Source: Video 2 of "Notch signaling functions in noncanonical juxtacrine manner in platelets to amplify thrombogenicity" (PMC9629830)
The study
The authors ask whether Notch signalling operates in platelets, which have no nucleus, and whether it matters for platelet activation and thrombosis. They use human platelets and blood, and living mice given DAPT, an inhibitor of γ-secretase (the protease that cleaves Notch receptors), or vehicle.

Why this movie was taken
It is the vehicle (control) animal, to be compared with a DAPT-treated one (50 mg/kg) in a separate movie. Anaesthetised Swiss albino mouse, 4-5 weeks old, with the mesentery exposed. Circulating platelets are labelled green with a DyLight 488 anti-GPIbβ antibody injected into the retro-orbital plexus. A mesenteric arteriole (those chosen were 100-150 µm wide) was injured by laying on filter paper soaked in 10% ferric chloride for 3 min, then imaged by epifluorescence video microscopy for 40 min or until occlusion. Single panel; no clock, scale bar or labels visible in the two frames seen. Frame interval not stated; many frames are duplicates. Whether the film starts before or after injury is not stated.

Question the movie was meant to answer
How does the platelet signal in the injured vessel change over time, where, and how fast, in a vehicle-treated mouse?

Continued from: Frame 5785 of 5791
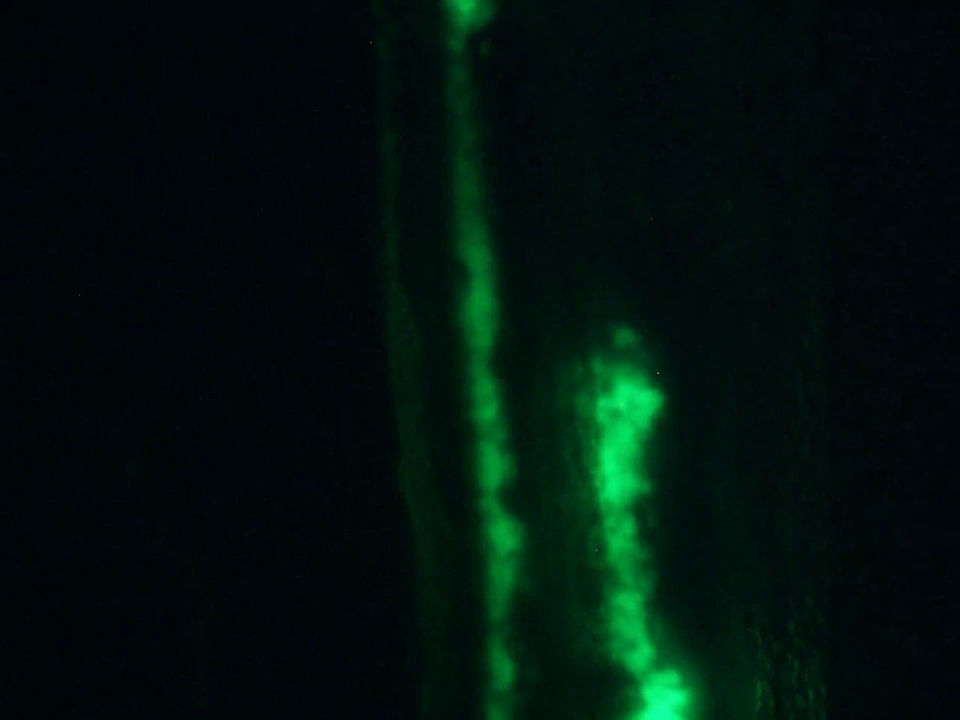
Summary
Platelets carrying anti-GPIbβ label circulate past an endothelium that normally repels them. After ferric chloride injury, they probably bind exposed collagen and von Willebrand factor, then recruit others through ADP, thromboxane, thrombin and αIIbβ3. The label reports only where platelets gather, not activation or fibrin. Times are frame numbers, as no interval is known.

The vessel held no visible thrombus at frames 1-37. By 229, platelets had attached as small, unstable foci. Larger thrombi formed at fixed wall sites by 577, a beaded row by 673, and a nearly continuous mural thrombus by 1405. Afterwards, local growth and loss alternated, with partial bridging but no lasting occlusion visible. A second row of platelets appeared between 2881 and 3613, probably in a companion venule. From about 4100 the middle of the original thrombus repeatedly filled and abruptly lost its lumen-side layer, roughly every 200 frames later on, probably as emboli. The second row became the main site of net gain by 5677. Two separate deposits remained at 5785.

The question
The movie answers this partly. Platelet signal rises from no visible thrombus (1-37) to foci (229), a beaded row (673) and a nearly continuous wall deposit (1405), its area growing about sixfold between the last two under steady light. It then fluctuates through local recruitment and shedding rather than rising steadily, with sharp losses near 4101, 4511, 4711, 4941, 5121, 5331, 5521 and 5721. Signal concentrates along one arteriolar wall, then also in a second row (3613, 4417), whose area grows more than fourfold between about 4960 and 5680. No occlusion is visible, though flow was not measured.

Speed in minutes cannot be given, because frame interval, injury time and possible gaps are unknown. Changes of light near 241, 671, 1651, 2881 and 3621, and of view and focus, limit intensity comparisons. One vehicle animal gives a baseline; it cannot show what γ-secretase contributes.

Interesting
1. The mural thrombus repeatedly loses its lumen-side layer while wall-side platelets remain. This suggests a firm base under a weakly bonded shell. I am fairly sure of the pattern, not its cause. Labelling P-selectin and fibrin, or blocking P2Y12 or thrombin, would test it.

2. The middle ridge builds gradually and collapses abruptly at nearly regular intervals, and its notch reopens near the same site. Neighbouring deposits do not jump with it, so skipped time is unlikely. A ridge that breaks on reaching a critical protrusion, fed by a steady supply, could explain this. The DAPT movie shows no such regular cycle between its frames 1701 and 4101, but two animals cannot establish a drug effect. Timestamped, fixed-exposure imaging with flow measurement and downstream embolus counts would test it.

3. The second row starts late and ends with more retained growth than the original wall. Its clumps creep along the vessel axis in the opposite direction to those on the original thrombus, as expected for a venule beside an arteriole, where lower shear would favour retention. I am confident of the late growth and the opposite creep, and fairly confident of the venule. Imaging with a plasma dye, red-cell velocity and arterial and venous markers would settle it.

